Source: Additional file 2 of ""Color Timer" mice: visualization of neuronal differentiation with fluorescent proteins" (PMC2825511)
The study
The authors make transgenic mice in which fluorescent proteins of different colours are driven by cell-type-specific gene regulatory elements, and test how well the colours report the stages of neural cells in embryonic and adult brain.

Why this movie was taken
It is a live test of the double transgenic mouse. Cerebral cortex from E14.5 embryos carrying nestin/KOr (line #70) and DCX-EGFP was isolated, cut by hand with a knife, embedded in collagen and time-lapse imaged on an LSM5 PASCAL microscope. KOr (Kusabira-Orange, 543-nm excitation, appears red here) is driven by nestin regulatory elements, intended to mark neural stem cells; it carries a PEST sequence for higher temporal resolution. EGFP (488-nm excitation, green) comes from a doublecortin (DCX) BAC transgene, intended to mark immature neurons. Cells with both signals would look yellow. Single merged panel; the arrow, added by the authors, points to one cell. Scale bar 50 µm. Frame interval and total duration are not stated.

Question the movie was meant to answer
Where are the red and green signals in the cortical tissue, and does the colour of individual cells, including the arrowed one, change or stay the same over time?

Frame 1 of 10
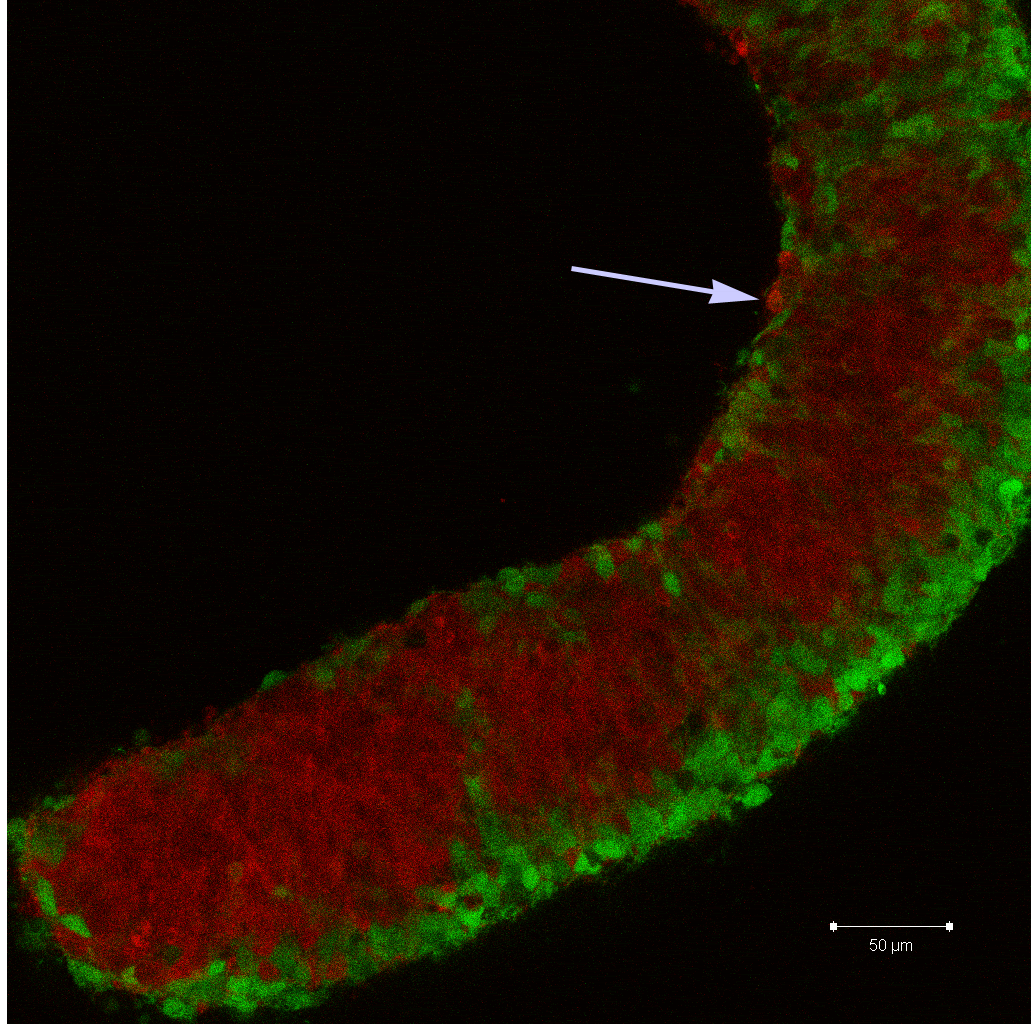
The embryonic cortical wall is a neuron-producing epithelium. In the E14.5 mouse cortex, radial glial stem cells span the wall; their nuclei shuttle within the ventricular zone and divide at the ventricular surface, and their daughters move outward, directly or through intermediate progenitors, to become neurons near the pia. Nestin-driven KOr should report the stem-cell state, and its PEST sequence speeds protein turnover so that signal fades sooner once the nestin elements shut off. DCX-EGFP should report commitment to the neuronal lineage, since doublecortin is a microtubule-binding protein of migrating young neurons. The movie asks whether single living cells keep one reporter or switch.

At the start the two populations are already largely segregated. KOr fills the densely packed inner and middle wall, while the brightest EGFP cells form a band several cells deep along the convex margin, probably the pial side where neurons settle. Weaker EGFP cells are scattered between, some with mixed signal, perhaps cells in transition or simply overlapping neighbours. EGFP cells also dot the concave, presumably ventricular, edge; they could be newly born neurons or cells displaced by cutting. The arrowed cell sits at that edge, KOr-bright and compact, consistent with a progenitor near the surface where divisions occur, though one frame cannot show that it is dividing.

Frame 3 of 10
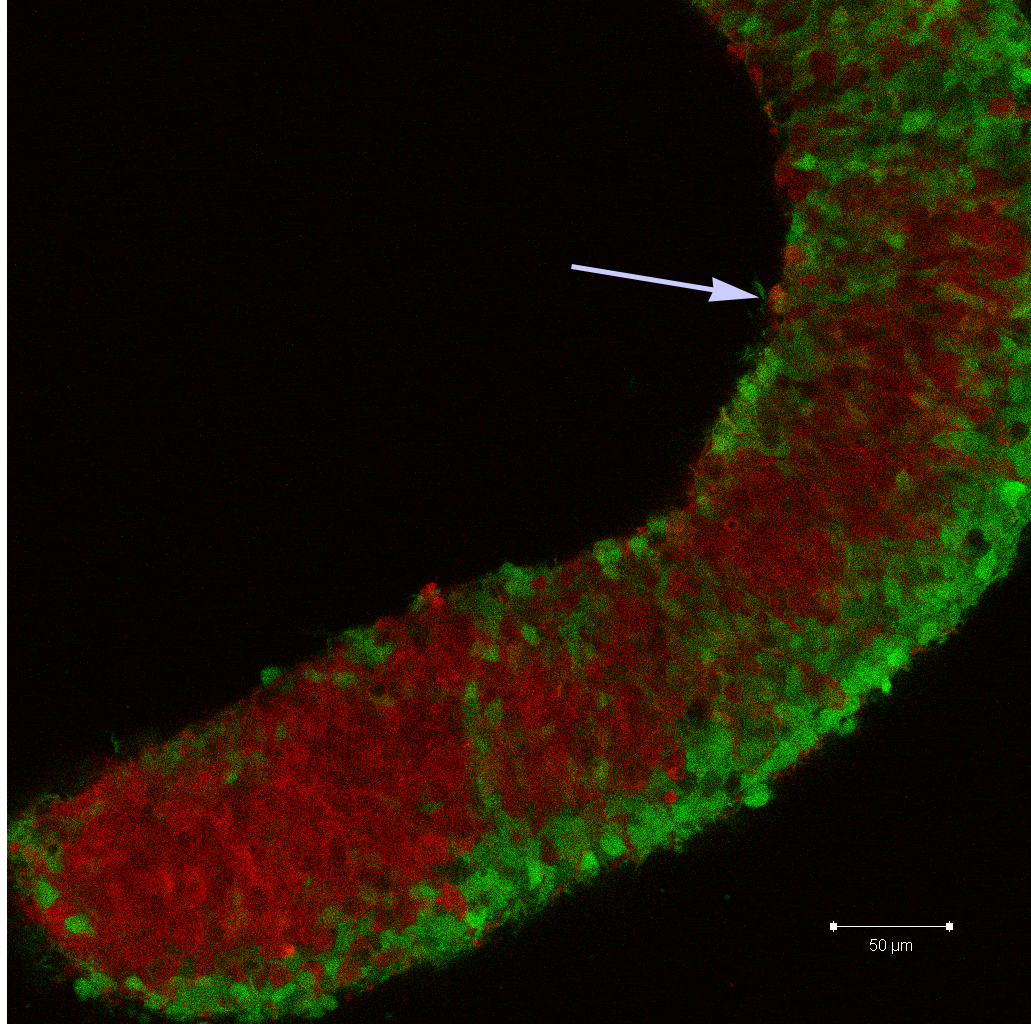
More of the wall now reads as neuronal. DCX-EGFP cells have become brighter and more numerous between the pial band and the KOr-rich core, and along the presumed ventricular edge, so the zone of pure KOr has narrowed, most clearly in the upper and middle wall. Progenitor daughters are probably switching on the DCX transgene in place, while EGFP-positive cells also move through the wall. With an unknown frame interval, individual cells cannot be matched well enough to separate the two. A small shift in focal plane could also bring new EGFP cells into view, as cell outlines are sharper overall.

The arrowed cell remains at the edge and compact, but its signal has shifted from mostly KOr toward a KOr–EGFP mixture. That fits EGFP accumulating before the existing KOr has been degraded, the overlap expected if a nestin-expressing cell begins neuronal differentiation. Signal from an adjoining EGFP cell could contribute. KOr remains strong toward the cut end, so the reporter has not been lost throughout the tissue.

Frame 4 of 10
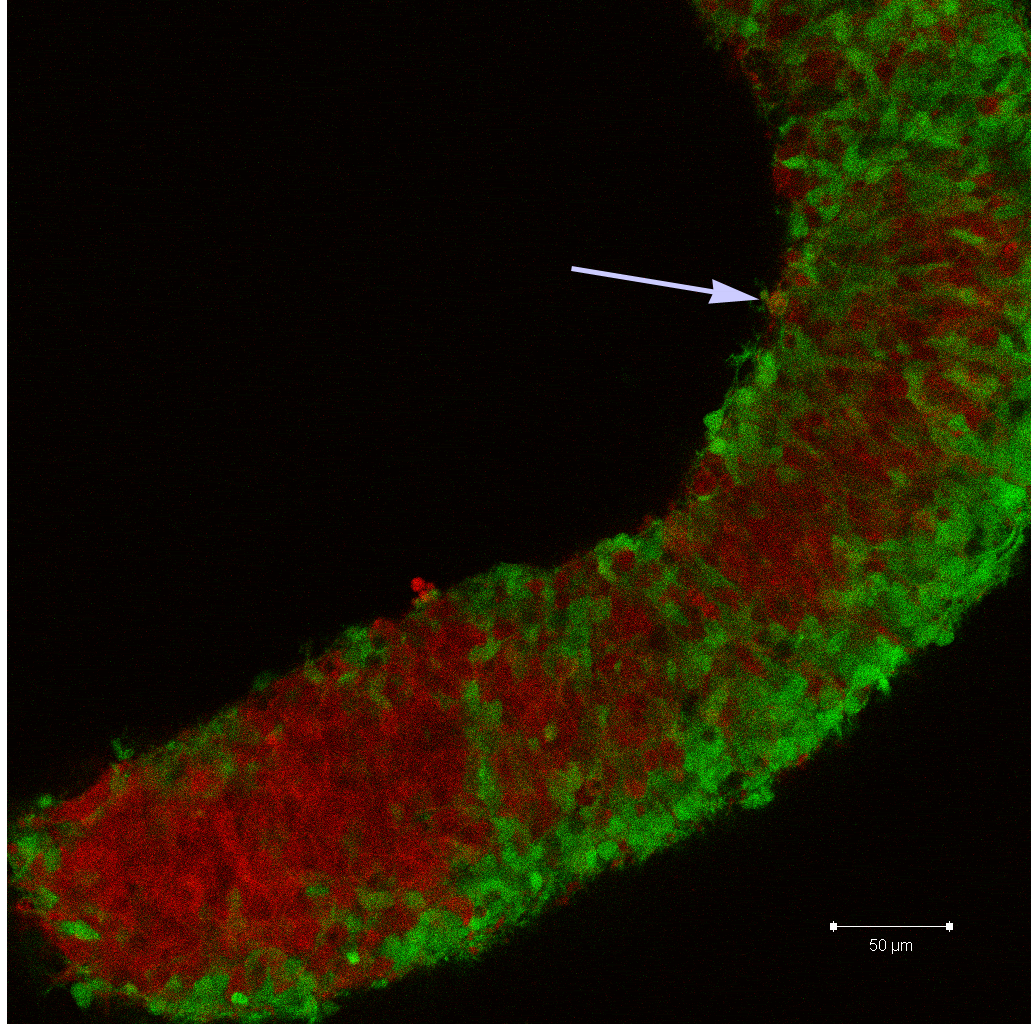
The neuronal compartment keeps expanding inward, and the progenitor core is breaking up. In the middle and outer wall, DCX-EGFP cells now sit between KOr cells that formed a nearly continuous mass before, and many in the upper wall are elongated across its thickness, the orientation expected of radially migrating young neurons. A narrow column of EGFP cells crosses the core nearer the cut end. It has stood in the same place since the start and has brightened there, so cells accumulating DCX-EGFP in place must account for part of the change, with migration and a changed focal plane possible additions. Toward the cut end the core stays strongly KOr-positive, so the shift is uneven along the wall.

Large round KOr cells stand out at the presumed ventricular edge. Rounding for division is one reading, but the pair farther along the edge from the arrowed cell has been recognisable there since the start, so it need not be mitotic, and no split is visible. Toward the cut end, a KOr-bright cell at that edge has given way to a cluster of small round bodies outside the tissue, probably a dying, extruded cell.

The arrowed cell stays at the edge with mixed signal in about the same balance as before, so its overlap has persisted rather than resolved.

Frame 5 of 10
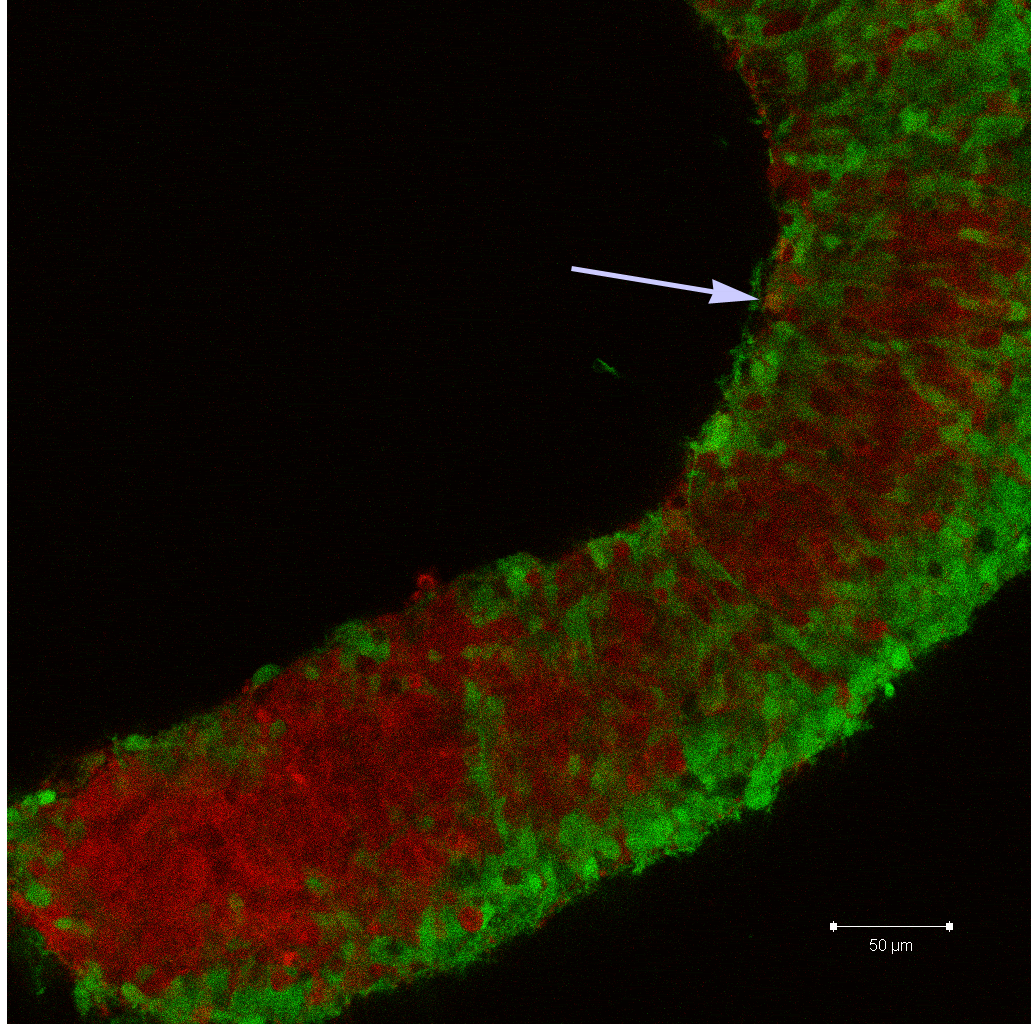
Young neurons in the wall now show the polarised shape used for radial migration. In the middle wall, a DCX-EGFP cell has a spindle-shaped body drawn out toward the pia and a thin process trailing back to the presumed ventricular edge. Nearer the cut end, the EGFP column still runs across the KOr-rich core into the outer band. It has held its place since the start, so it may mark a radial path or a local group of differentiating cells, but its cells are not seen travelling along it. EGFP-positive neurons have also extended thin processes over the ventricular surface beside the arrowed cell, longer than the short tufts seen there before.

The core has not broken up further: KOr cells again form broad patches in the middle and upper wall, and EGFP is slightly lower than in the last frame, though still above the frame before that. A different focal plane could explain this small step back, since the shed KOr bodies off the ventricular edge have also dimmed. The KOr pair near the arrowed cell is still round and in the same place, which makes a brief mitotic rounding less likely for those cells; no division is shown.

The arrowed cell still holds mixed signal, less sharply outlined but in nearly the same balance, and with about twice the EGFP it began with. The early gain has therefore held without advancing further in this step.

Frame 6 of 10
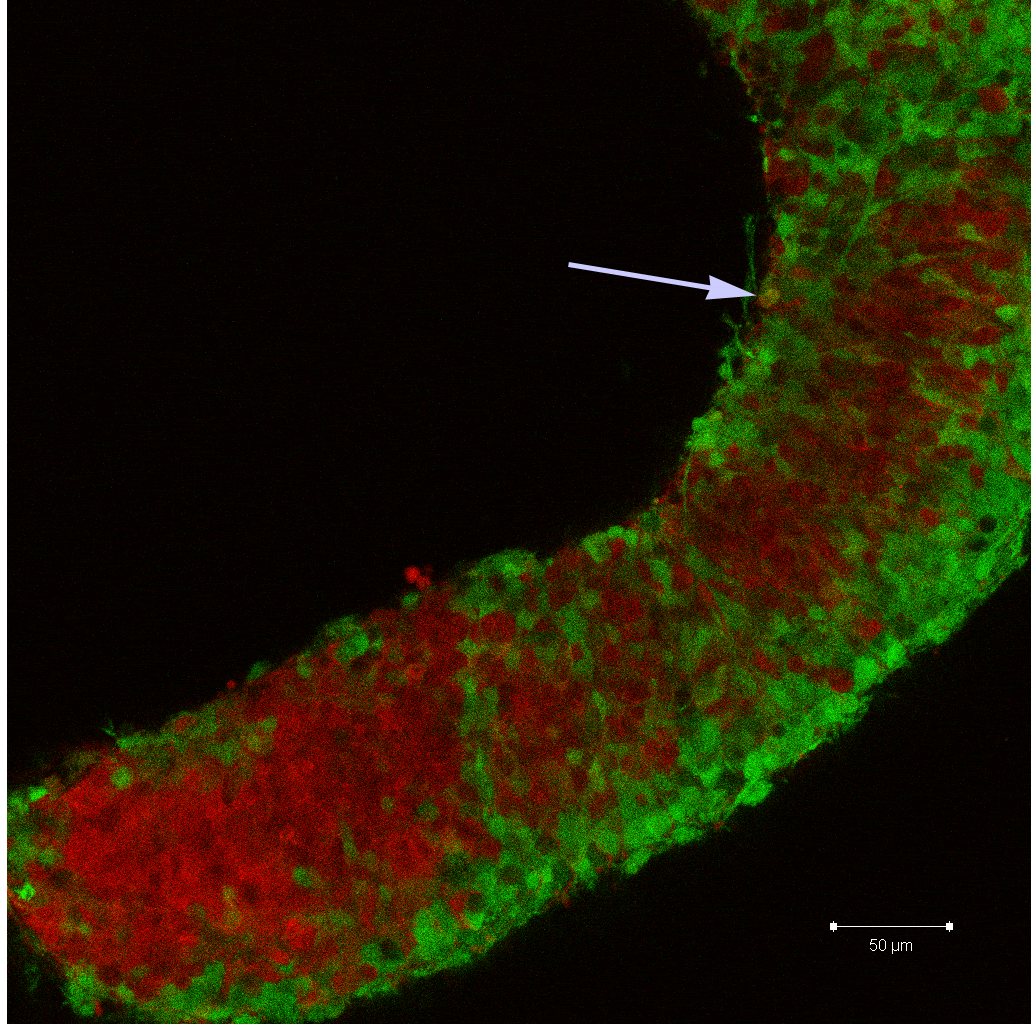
Neurons and KOr cells keep intermixing without a wholesale change of reporter. The column of EGFP cells crossing the core nearer the cut end persists and is brighter. Some EGFP cells and processes in the upper wall run across its thickness, as expected of radially migrating neurons, but the clearest process there, about 50 µm long, runs obliquely along the ventricular surface instead. It could belong to a tangentially migrating interneuron or to a young neuron growing an axon; its cell body cannot be identified. Another EGFP process now stretches along the ventricular surface past the arrowed cell, longer than the tufts seen there before, so young neurons at that edge are probably extending neurites over it. The spindle-shaped neuron in the middle wall and its trailing process are still there, and its body has not advanced.

The wall itself is thickening, with the ventricular edge moving into the cavity. Growth, swelling and flattening of the explant in culture could each contribute.

KOr is not confined to the inner wall. A KOr cell just beneath the pial band now has a rounder body at its outer end; it could be a progenitor dividing away from the ventricle or a young cell retaining KOr, but neither division nor migration is shown.

The arrowed cell is again compact and distinct at the inner edge. Its EGFP is now nearly three times the starting level and about equal to its KOr, which makes a neighbour's signal a less likely explanation and supports real overlap in one cell.

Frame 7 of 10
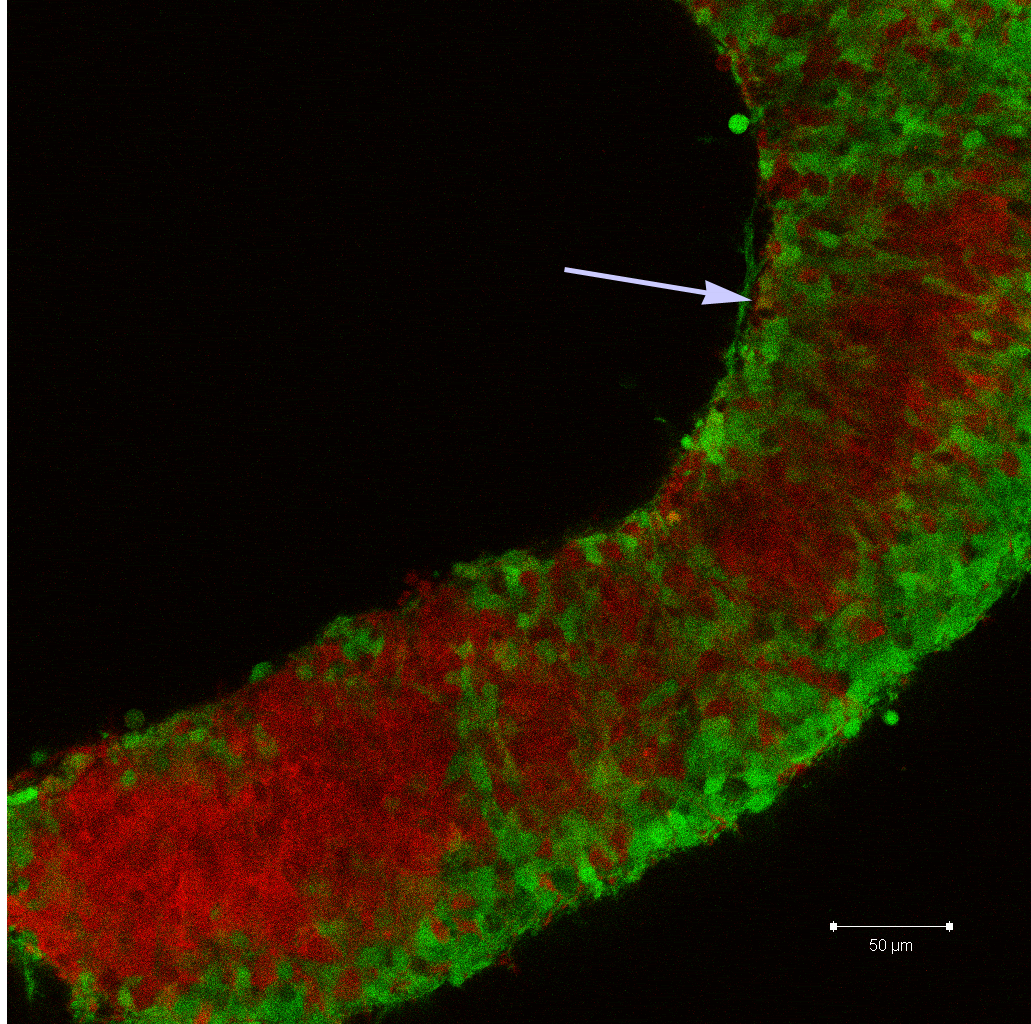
The cut tissue now has round neuron-lineage cells lying free beside it. Smooth, round DCX-EGFP cells sit just outside the wall, a bright one off the upper ventricular edge and another off the pial margin, about 6 µm across; a faint one lies along the inner edge toward the cut end, where a similar body was visible at the start. The pial one lies some 13 µm beyond a small bright EGFP body that sat at that margin in earlier frames, and could be the same cell pushed outward. They were probably squeezed out of damaged surfaces and have lost their processes; migrating neurons would be elongated and still embedded. Their retained EGFP suggests intact membranes, so death is not shown.

Inside the wall, the overall pattern holds. The EGFP column still crosses the KOr core, while KOr again looks more continuous in the middle wall and the shed KOr bodies off the ventricular edge have dimmed again. Both resemble the frame two steps back, so an alternating focal plane explains this dip better than cells switching back. The wall is thicker again, and KOr in the core toward the cut end continues to brighten. Thin KOr strands run along the pial surface, perhaps radial glial endfeet or nestin-expressing vessel cells.

The EGFP strand over the ventricular surface now runs unbroken past the arrowed cell, further evidence of neurite growth there. The arrowed cell still carries mixed signal but is less compact and distinct, with no completed switch. A second mixed cell stands out farther along the inner edge, where mixed signal has been visible since the third frame, so reporter overlap is probably not unique to the arrowed cell.

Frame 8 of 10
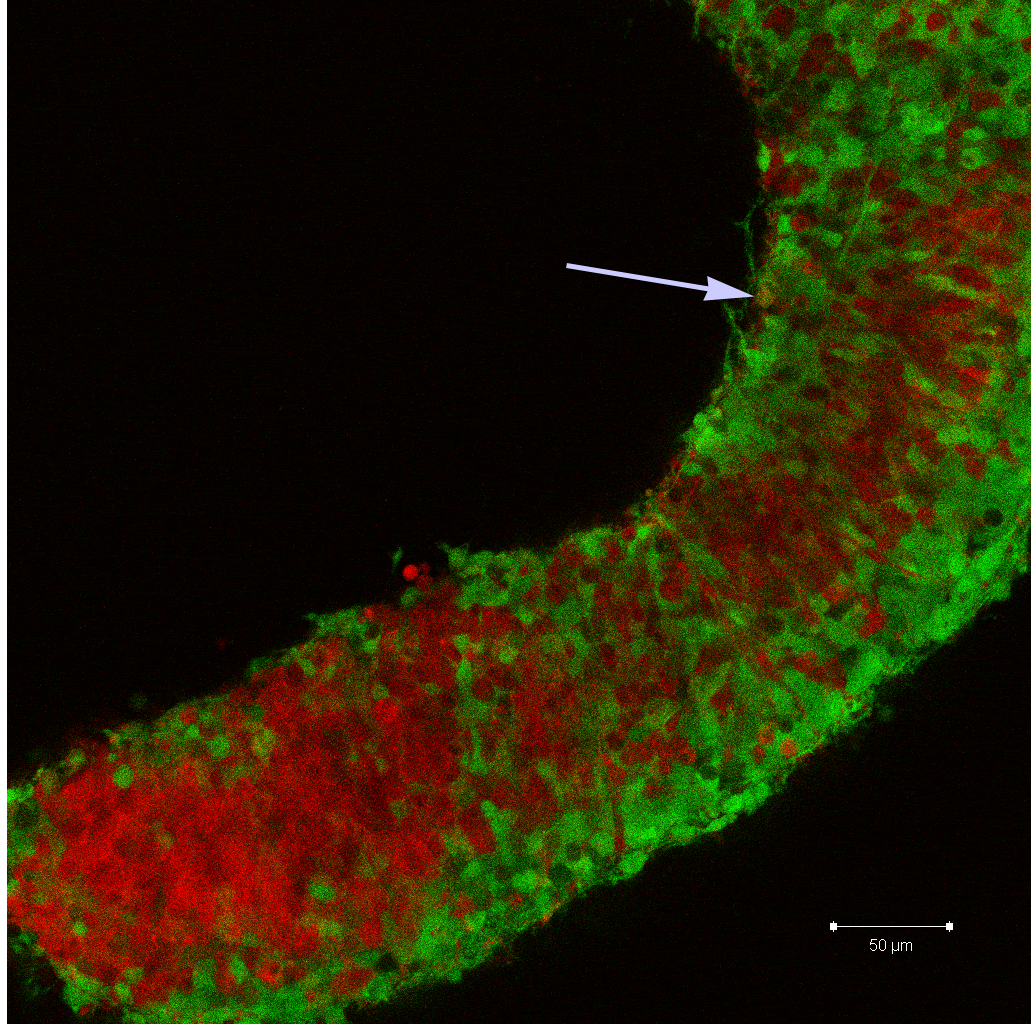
The scaffold that guides radial migration is now easier to see. Thin KOr processes run through the outer wall into the EGFP neuronal band, the clearest nearly reaching the pia, as expected of radial glial basal fibres. Between them, spindle-shaped DCX-EGFP cells in the middle wall lie in the same radial orientation, probably young neurons associated with these fibres. The most recognisable spindle cell has stayed in place through several frames, so climbing is not shown. Sharper focus likely reveals much of this, so it shows organisation more than new movement. Rounded KOr cells, one with mixed signal, lie just beneath the pial band; their identity is uncertain.

The EGFP process that runs obliquely along the surface in the upper wall is visible again in nearly the position it had two frames ago. The shed bodies also come and go: the free EGFP cells are gone or faint, while the KOr bodies off the ventricular edge are bright again where they were bright before. This is probably the same extruded debris returning to focus rather than a newly shed cell, and the EGFP cells have probably left the plane in the same way, though loss of fluorescence is not excluded. EGFP within the wall is nevertheless higher than at any earlier time, including earlier frames of similar appearance, so DCX-EGFP is still accumulating beneath these focus changes.

The arrowed cell is compact and distinct again, still carrying both reporters in nearly equal strength. The second mixed cell is no longer separate: mixed signal remains within about 5 µm of its position but overlaps an EGFP cell, so it gives little support for lasting overlap elsewhere.

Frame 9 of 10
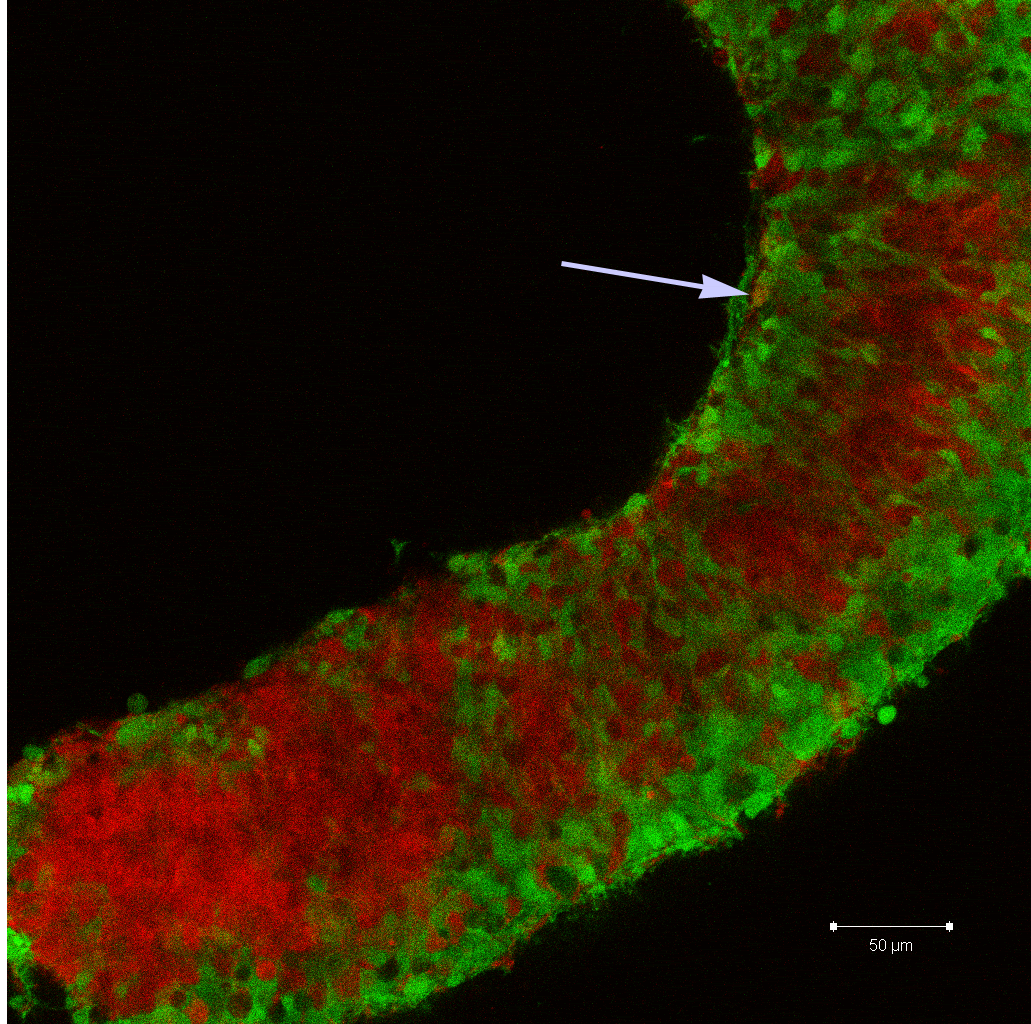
The cortical wall keeps its layout, and the apparent return of KOr is not a reversal of neuronal commitment. The KOr progenitor core again looks more continuous in the middle wall, the EGFP column crossing it is less distinct, and the KOr basal processes and rounded cells beneath the pial band are mostly out of view. This resembles the pattern two notes ago, so a returning focal plane explains it better than cells switching reporters back and forth. Compared with that earlier, similar plane, total EGFP is slightly higher. KOr toward the cut end is the brightest yet, so nestin-driven expression has probably been sustained there; with the PEST sequence speeding turnover, old protein alone should not brighten. The wall has continued to thicken.

The round EGFP cell off the pial margin is bright again, where only a faint trace remained. It was therefore probably out of focus rather than drained of its fluorescence, and its membrane is probably still intact. The KOr bodies off the ventricular edge have faded in the same step, as they have in each similar frame, so they too have probably left the plane rather than broken down.

The arrowed cell remains at the ventricular edge with both reporters, perhaps flatter and slightly more KOr-weighted, within its earlier fluctuations and still far from its nearly pure KOr start. EGFP-positive processes lie alongside it, so some overlap from neighbours remains possible, but persistent co-expression still fits best.

